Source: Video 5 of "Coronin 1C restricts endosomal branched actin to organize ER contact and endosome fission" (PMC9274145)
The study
The authors use live confocal imaging of cultured COS-7 cells (monkey kidney line) to ask how branched actin and the type I coronins (COR1A, COR1B, COR1C), which bind actin and the ARP2/3 complex, act at late endosome buds. Buds are extensions of the endosome membrane, distinct from the round vacuole, into which cargo to be recycled is sorted.

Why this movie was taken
It is the control for coronin depletion by siRNA; this cell received control siRNA. Left panel: mCh-Rab7, marking late endosomes (gray; the caption also says magenta, but the frames show gray). Middle: α-actin-mNG, a fluorescent nanobody against actin (green). Right: merge. Images were taken every 2 s and play at 4 frames/s; no clock is printed. The movie pauses at one point, where an arrow marks a bud of interest. Scale bar 1 µm.

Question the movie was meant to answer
In a control cell, where is actin signal found relative to late endosomes and their buds, and does this change over time?

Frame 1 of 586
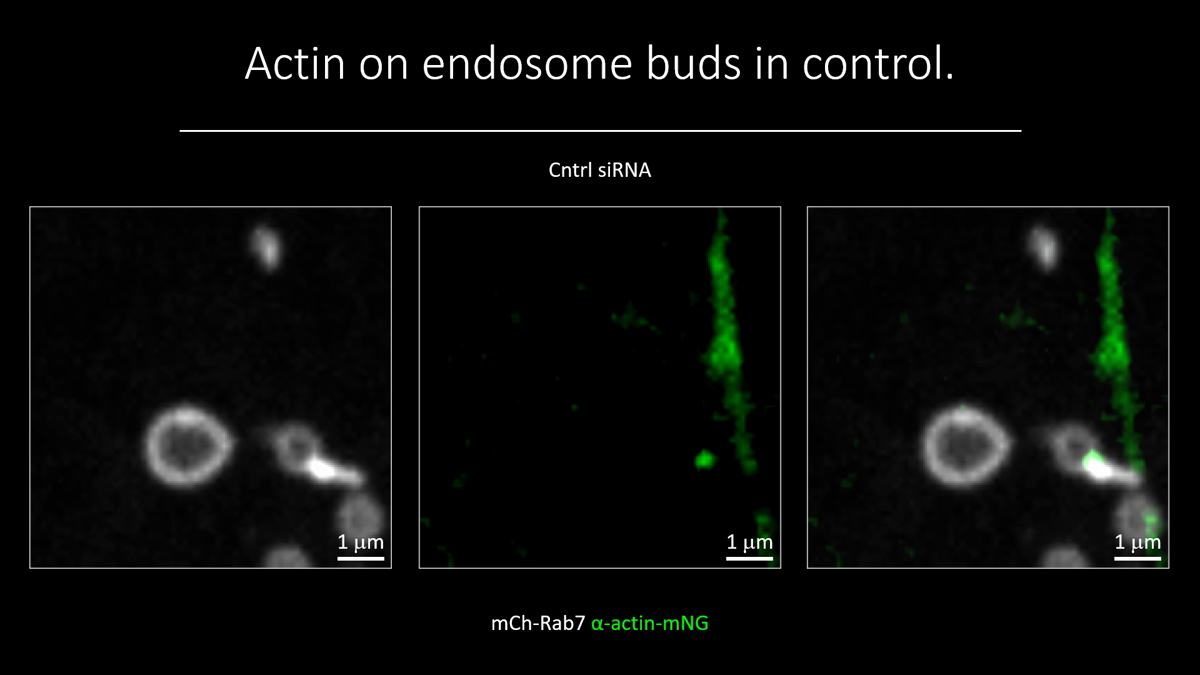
Late endosomes in this COS-7 cell sort cargo: what will be degraded stays in the round vacuole, while what will be recycled enters a bud that must later be cut off. mCh-Rab7 coats the membrane of both, so vacuoles appear as rings around an unlabelled lumen. In other work, the WASH complex activates ARP2/3 on endosomes to build small patches of branched actin, which help to shape and confine the sorting domain, and type I coronins bind such networks. Control siRNA should leave the coronins in place, so this cell sets the normal pattern of actin at buds.

At the start, a vacuole about 1 µm across adjoins a bright, elongated Rab7 structure, probably its bud, although a separate tubular endosome lying against it would look similar. One compact actin punctum sits where the two meet, as expected if actin assembles at a bud's base or neck rather than coating the whole endosome. The larger vacuole beside it carries little actin, only a faint speck on its rim. The long actin band nearby is probably a stress fiber or other bundle, separate from the endosomal patch. The nanobody reports actin but cannot show whether it is branched, and one frame cannot show whether the punctum stays with the membrane.

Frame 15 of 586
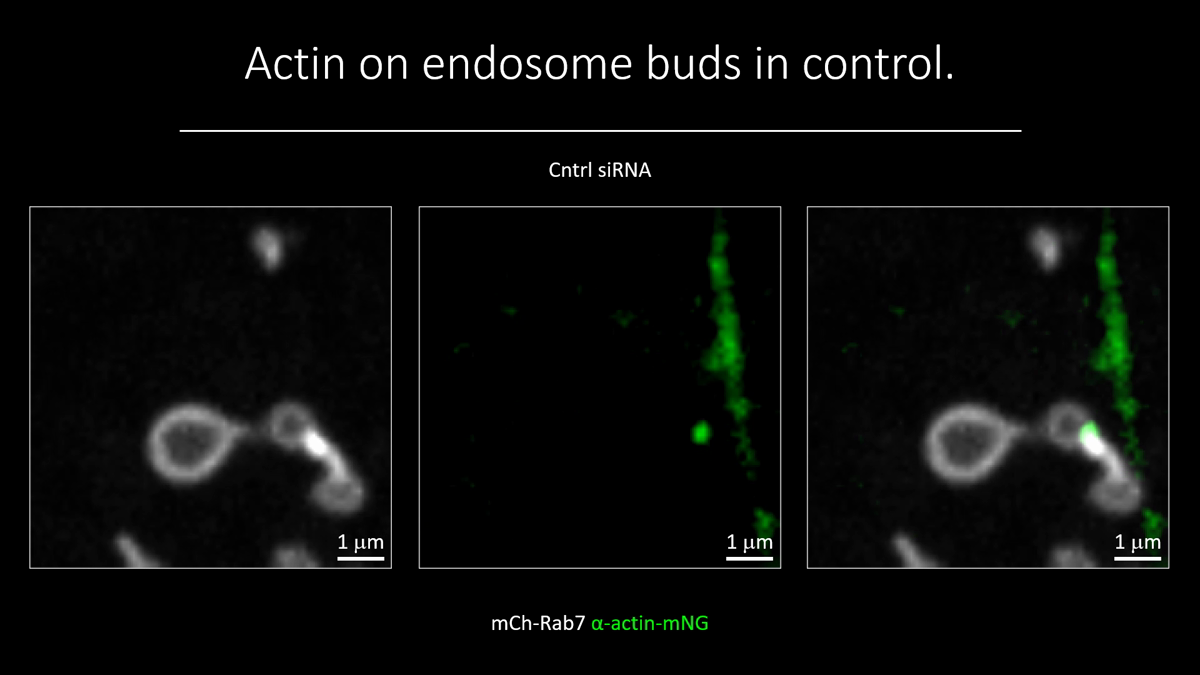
The actin punctum stays with the endosome membrane. As the bright Rab7 structure swings to a steeper angle, the punctum moves with it and still sits where that structure meets the small vacuole. This supports a patch anchored at a bud base or neck rather than actin passing by, though the interval is short, probably a few seconds. By contrast, the lower endosome moves away from the actin it overlapped earlier, which stays behind in line with the actin bundle, so that overlap was probably chance proximity.

The elongated structure now runs continuously into the lower endosome, so it may be that endosome's bud or a tubule bridging the two; the images cannot separate contact from continuity. The large vacuole has been drawn to a point, with a faint Rab7 thread reaching toward the small vacuole. That suggests pulling on its membrane, probably by motors on microtubules. No actin patch is visible there, and the speck on its rim has gone. Nothing has divided.

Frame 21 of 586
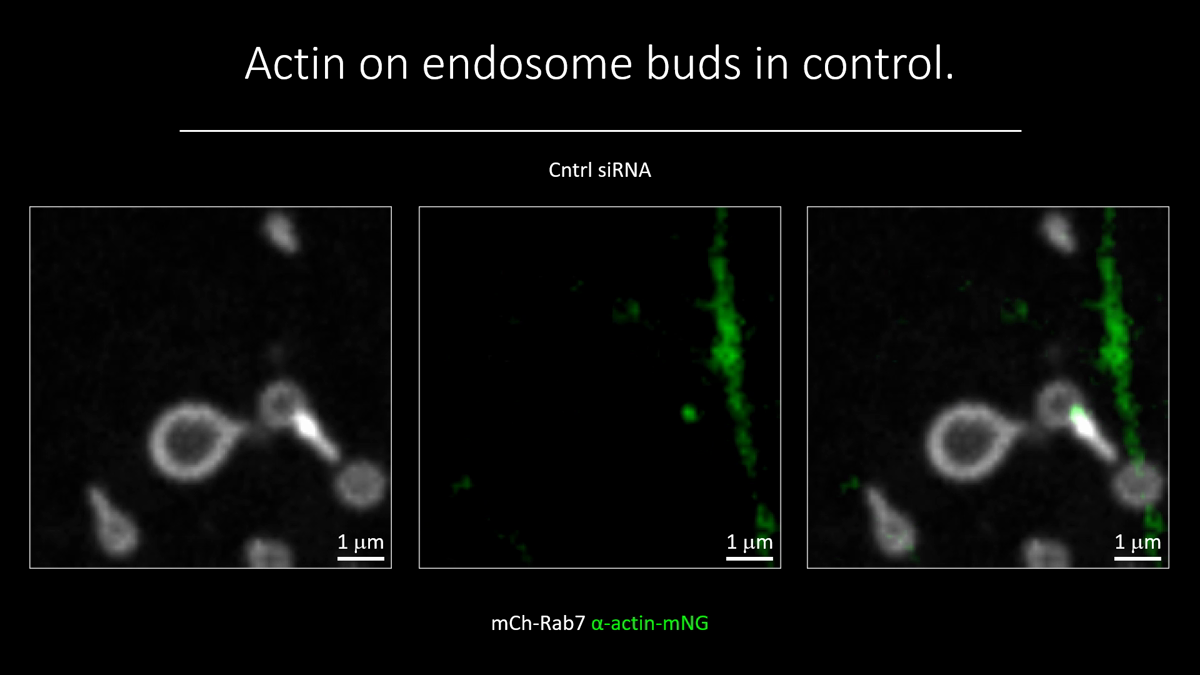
The lower endosome has come away from the elongated Rab7 structure. A dark gap now separates the two, and the freed endosome has rounded up, while the bright structure stays with the small vacuole and tapers to a free tip. This favours the structure being the small vacuole's own bud, rather than the lower endosome's bud or a lasting bridge as I suggested earlier.

The actin punctum sits at the vacuole end of the bud, not where the separation occurred, and the bud itself has not been cut off. So the break was probably the release of a brief contact, although a thin membrane link snapping would look the same. The punctum has kept its place at the base as the bud straightened, but looks smaller, perhaps through filament turnover or a shift in focus. The freed endosome now overlaps the actin bundle, again probably by chance. The large vacuole is still drawn to a point without a visible actin patch, so pulling on its membrane probably persists.

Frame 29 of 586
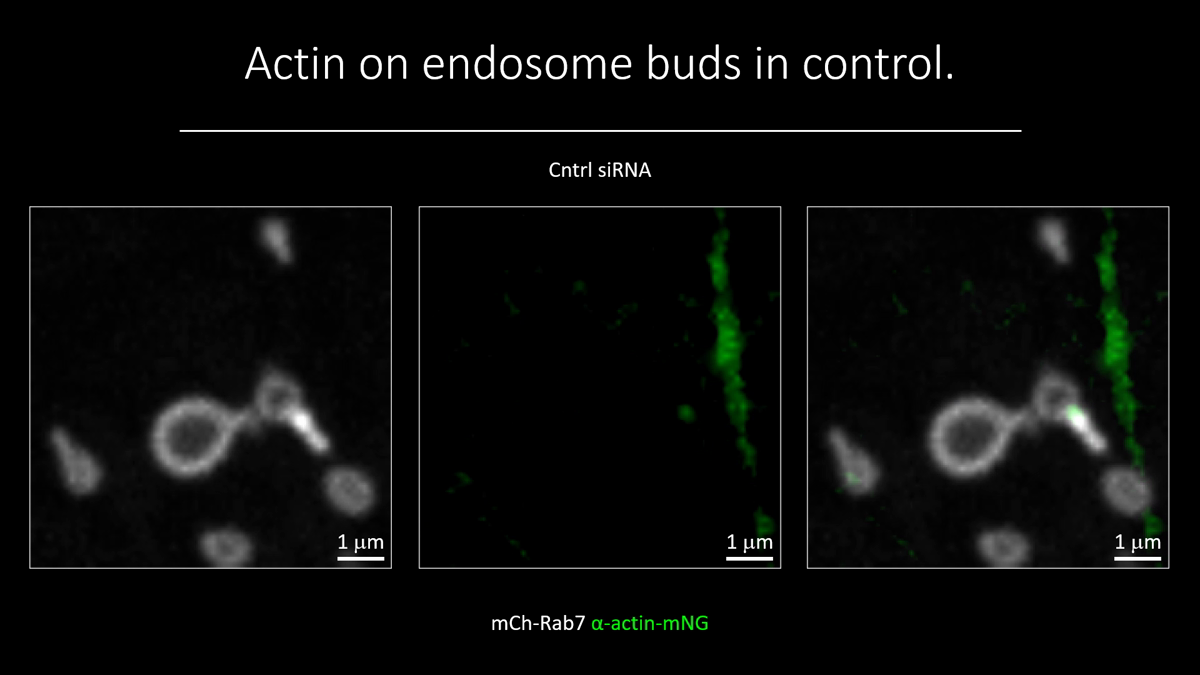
The bud stays attached to the small vacuole and its actin punctum stays at the base, now through another shift of the membrane, which further supports anchoring there. The punctum has lost about half its brightness in 2 s, having already weakened as the bud straightened, while the nearby bundle has dimmed by only about a quarter. Filament disassembly would explain this loss, although a focus change could add to it. The bud's free tip has drawn back a little and the gap to the released endosome has widened. The bud may be recoiling now that the contact is gone, although tilting out of the focal plane would also shorten it. Nothing has been cut off.

The large vacuole now extends a clearer Rab7-positive neck that reaches the small vacuole, where only a faint thread was seen before. This fits continued pulling, probably by motors or through a tether between the two endosomes; the images cannot show whether their membranes are joined. No actin patch marks this neck, so narrow Rab7 membrane does not always carry detectable actin. The tailed endosome at the lower left travels outward with its shape intact, and its weak actin signal is no stronger than scattered specks elsewhere.

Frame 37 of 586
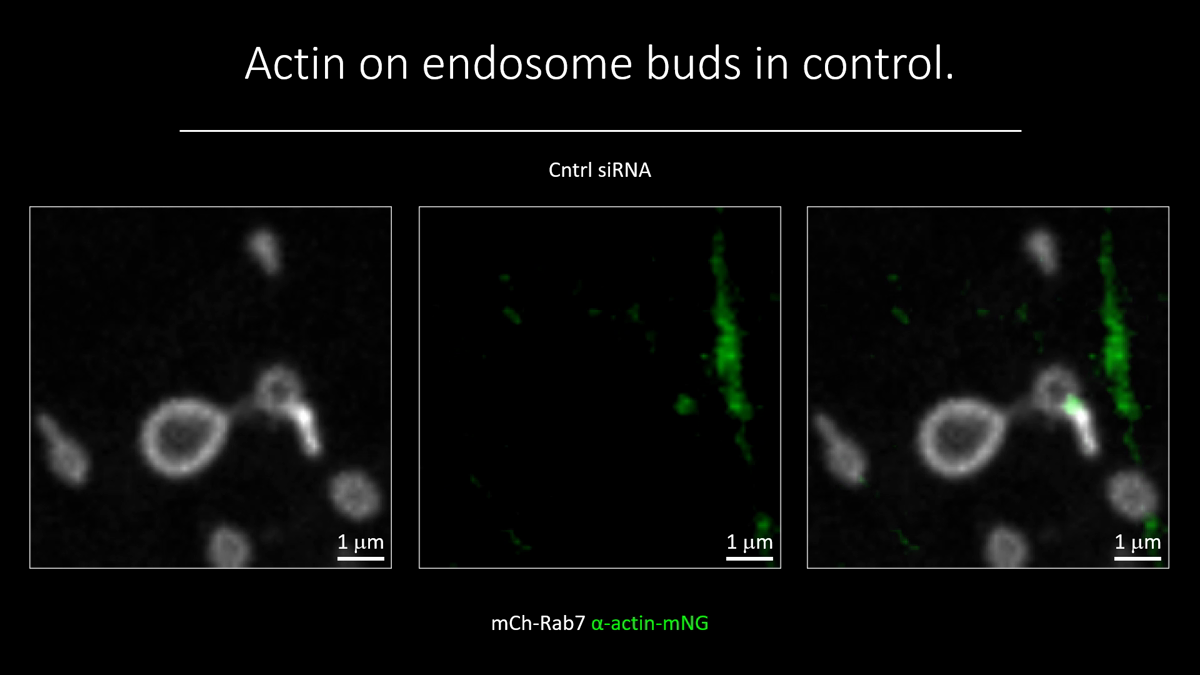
The bud keeps its actin patch while its shaft swings to a steeper angle. The base stays against the small vacuole with the punctum still on it, so the bud seems to pivot about its actin-marked neck, as expected if the patch is fixed to that membrane. The punctum has regained about a quarter of its brightness and covers more of the neck, though it remains about half as bright as at the start. The bundle did not brighten at the same time, so some new filament assembly at the neck is likely, but a return to focus could contribute. The bud remains attached.

The large vacuole has backed away slightly, and its neck has thinned to a faint Rab7 thread that still reaches the small vacuole. Stretching rather than parting suggests a physical link, probably a membrane tubule or a tethered contact, and it still carries no detectable actin. The tailed endosome moves farther outward, leaving only a faint actin speck at its trailing edge, so its earlier overlap was probably chance.

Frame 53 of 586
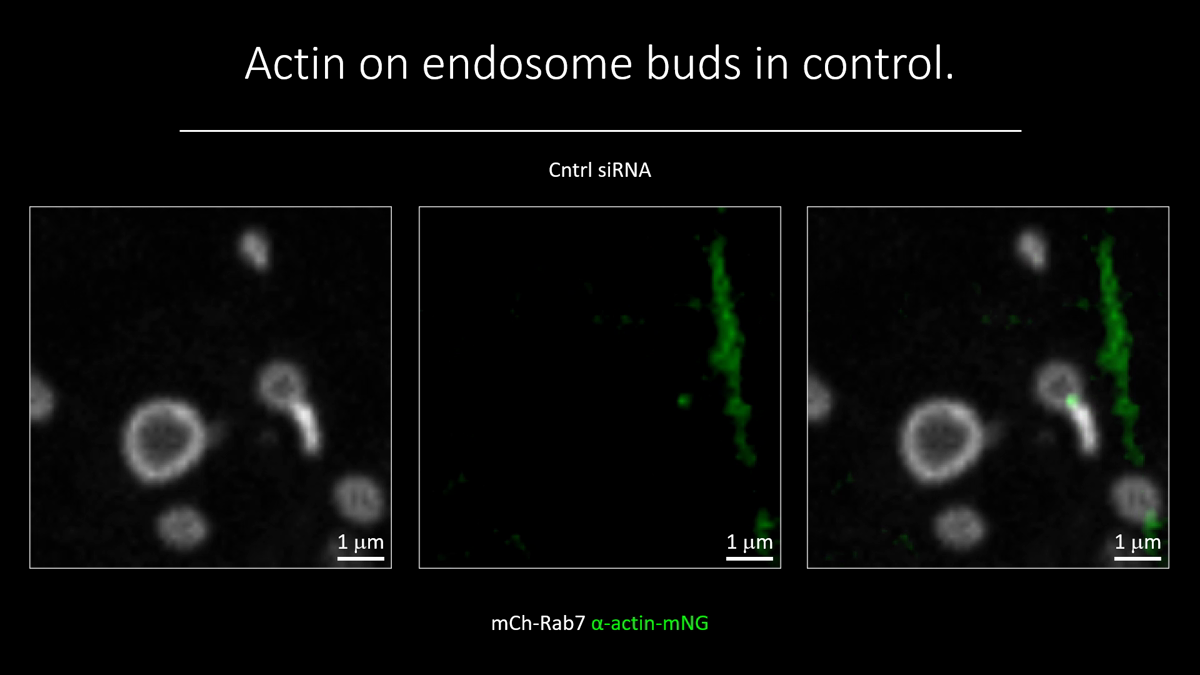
The link between the large and small vacuoles has given way. Its Rab7 thread first faded while the large vacuole was still drawn to a point. The large vacuole then moved away and rounded up, keeping only a short, blurred stub on the side that faced its neighbour. Rounding as the link disappears fits release of tension on the membrane, so the thread was probably a stretched tubule or tether that broke or let go. A tubule thinned below detection or lost from focus would look similar. A very faint Rab7 speck in the gap could be a remnant. No actin punctum appeared on this link as it was lost, so its loss did not need an actin patch detectable here.

The small vacuole's bud, by contrast, remains attached with actin still at its neck. The punctum has become more compact, but it has shrunk and recovered before, so this probably reflects filament turnover or focus rather than disassembly.

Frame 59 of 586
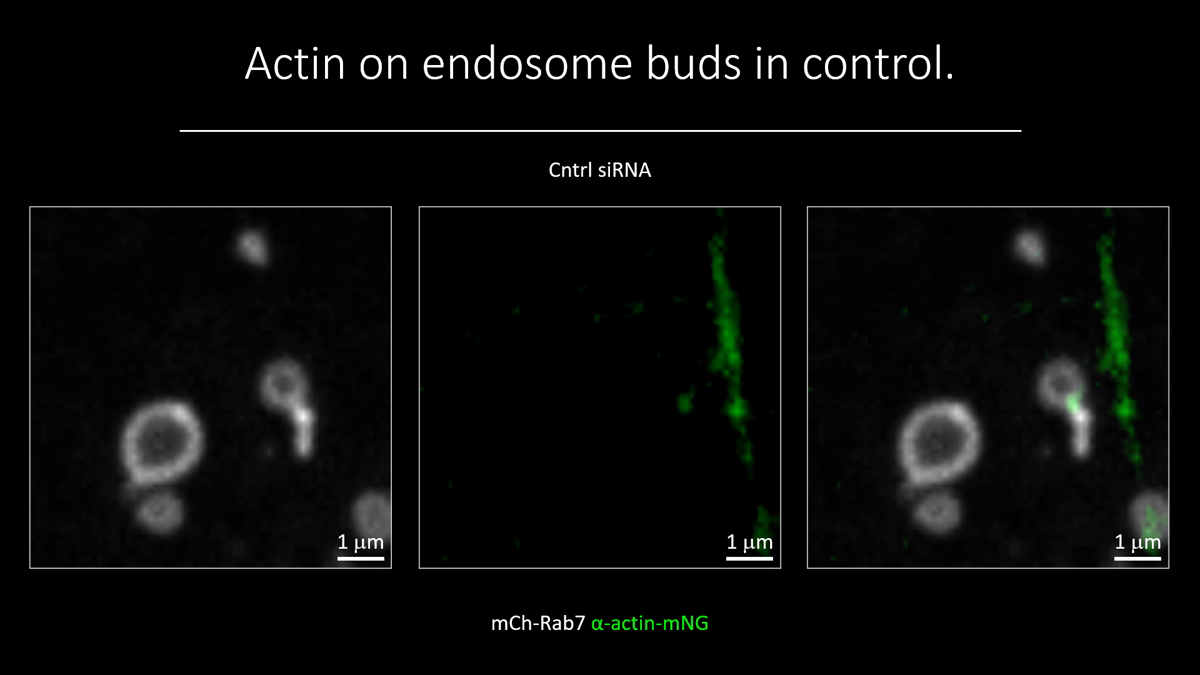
The small vacuole's bud remains attached, and actin now covers more of its neck. The punctum has spread from a compact dot into a larger patch with a faint arm along the vacuole's base, while the bud's shaft has swung to hang more steeply below it. Its peak brightness has fallen by about a fifth as it spread, and the total at the neck has risen only slightly, so a looser, rearranged network is more likely than a burst of new assembly. Rotation or a focus change could also expose more of the patch. The neck looks narrower and dimmer in Rab7 than the shaft, but the membrane still appears continuous, so the bud has not been cut off.

The large vacuole has lost its stub, probably by reabsorbing it, and is now drawn to a point near the small endosome that has moved up beside it. A faint Rab7 wisp extends from this point, suggesting a new pull or tethered contact, again without detectable actin. The faint speck left in the old gap persists, so it may be a membrane remnant of the lost link.

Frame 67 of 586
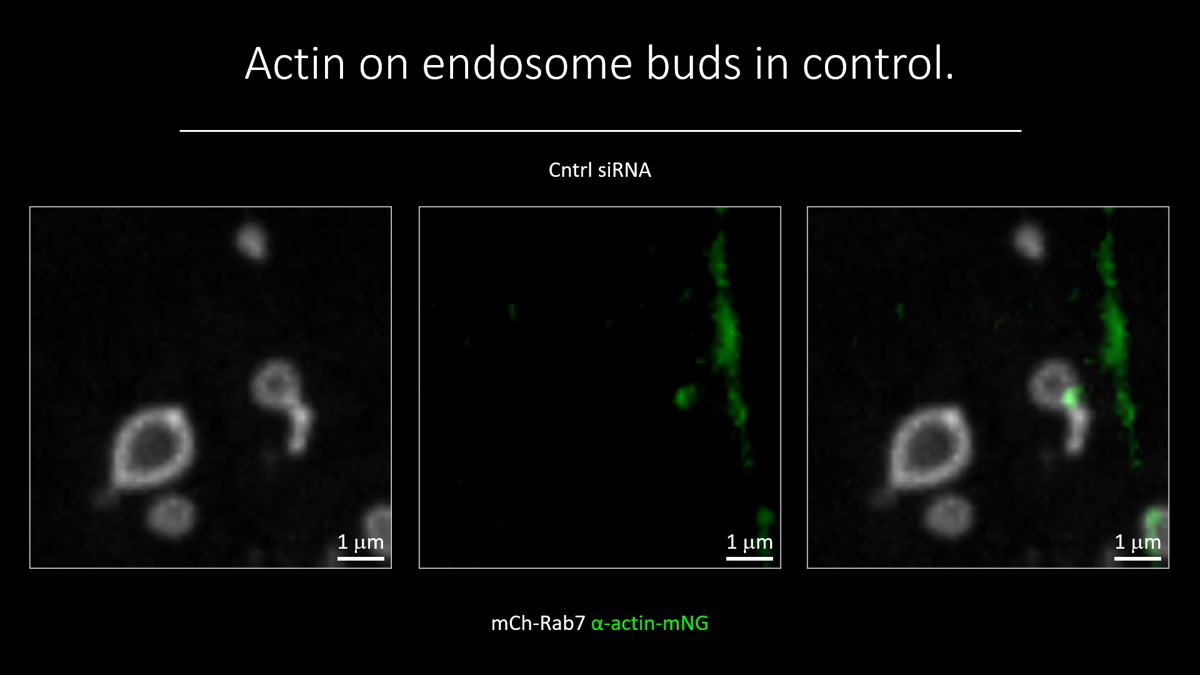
The bud remains attached to the small vacuole, and its neck keeps a strong actin patch while the membrane bends. The shaft now curves away from the neck instead of hanging straight, yet the patch has stayed in the angle between vacuole and bud and become brighter and broader. This fits continued filament assembly on membrane that is being bent, although focus could also contribute. The shaft is dimmer in Rab7, probably because it has tilted or shifted in focus. The neck is still bridged, so there is no sign of fission.

The large vacuole has moved away from the small endosome and become lemon-shaped, with a Rab7 wisp trailing from its sharper point. Because the wisp points away from the small endosome, a tether between them, which I suggested earlier, is now unlikely; motors pulling a tubule along a microtubule fit better. This point still has no detectable actin. The speck in the old gap has nearly faded, so its identity remains uncertain.

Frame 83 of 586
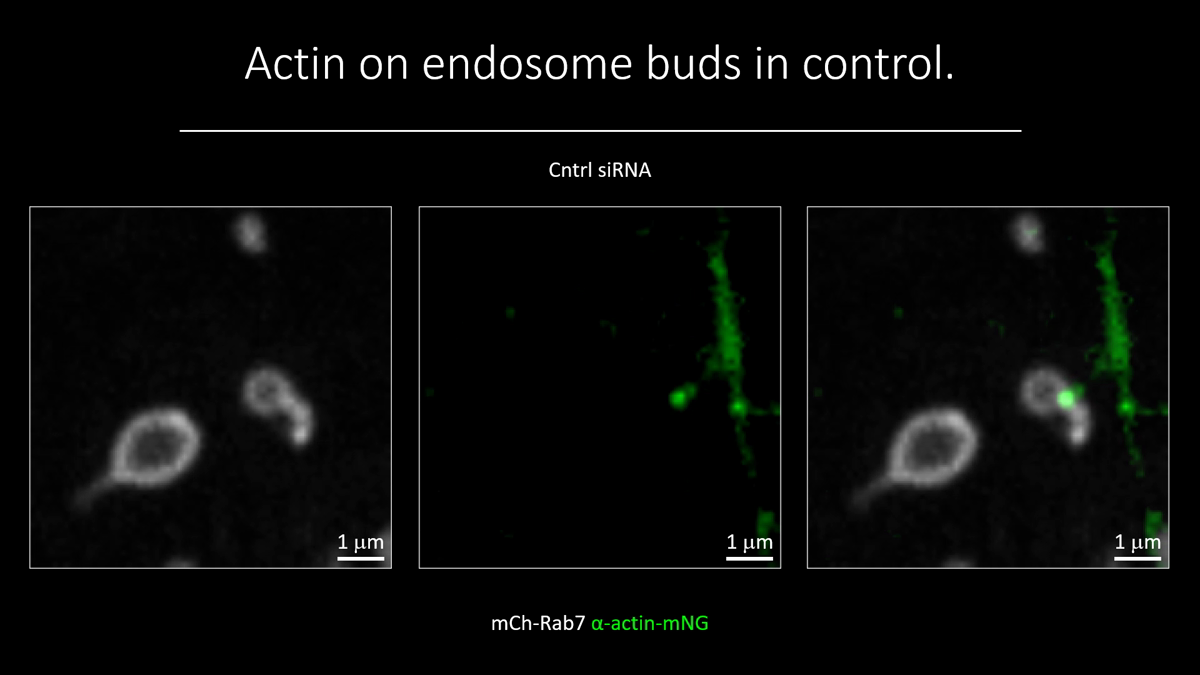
The large vacuole is now growing a tubule from its sharper end: the faint wisp has lengthened into a clear Rab7-positive extension approaching 1 µm, while the vacuole body has stretched along the same axis. This strengthens the idea of motors pulling membrane along a microtubule. The small endosome briefly came up beside the vacuole and then left, yet the tubule kept growing, so that endosome is not pulling it. No actin patch marks the tubule or its base, so extension does not need actin detectable here.

The small vacuole's bud remains attached, with its shaft curved and ending in a brighter tip. Its neck actin first spread without changing much in amount, then became a compact, intense punctum, nearly as bright as at the start, with a faint lobe facing the actin bundle. The bundle did not brighten in that last step, so filament assembly within a lasting patch fits better than a shared return to focus. The bundle has gained a thin side branch, but no continuous actin joins it to the patch. The endosome at the lower right has largely left while actin stays there, again suggesting chance overlap.

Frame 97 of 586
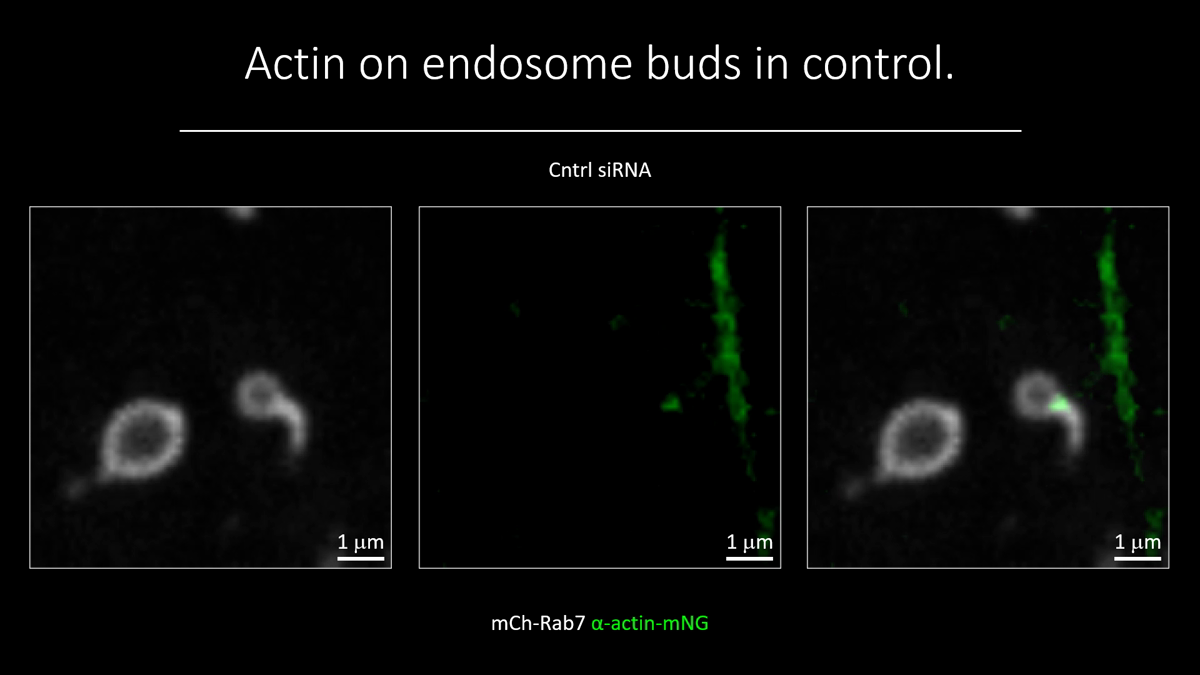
The bud's neck actin is being remodelled without leaving its site. The lobe facing the actin bundle first lengthened into a short arm, almost reaching the bundle, then disappeared as the patch shrank to a small wedge, still in the angle between vacuole and bud. The bundle's thin side branch also faded. A lasting connection to the bundle is therefore unlikely; filaments growing out from the patch and then disassembling would fit, though focus could contribute. The bud remains attached, and its bright tip has given way to a smoother, tapering shaft, perhaps because Rab7 membrane spread along it or the tip tilted.

The large vacuole has rounded up while its tubule has become fainter and uneven, with a dim swelling beyond a thin stretch near the base. Pulling has probably eased, but a faint link remains, so this is not yet fission. The tubule still has no detectable actin. A different endosome, leaving the field on the far side of the small vacuole, briefly overlapped weak actin, no stronger than the scattered specks nearby and gone by the end, so there is no sign of a patch on it.

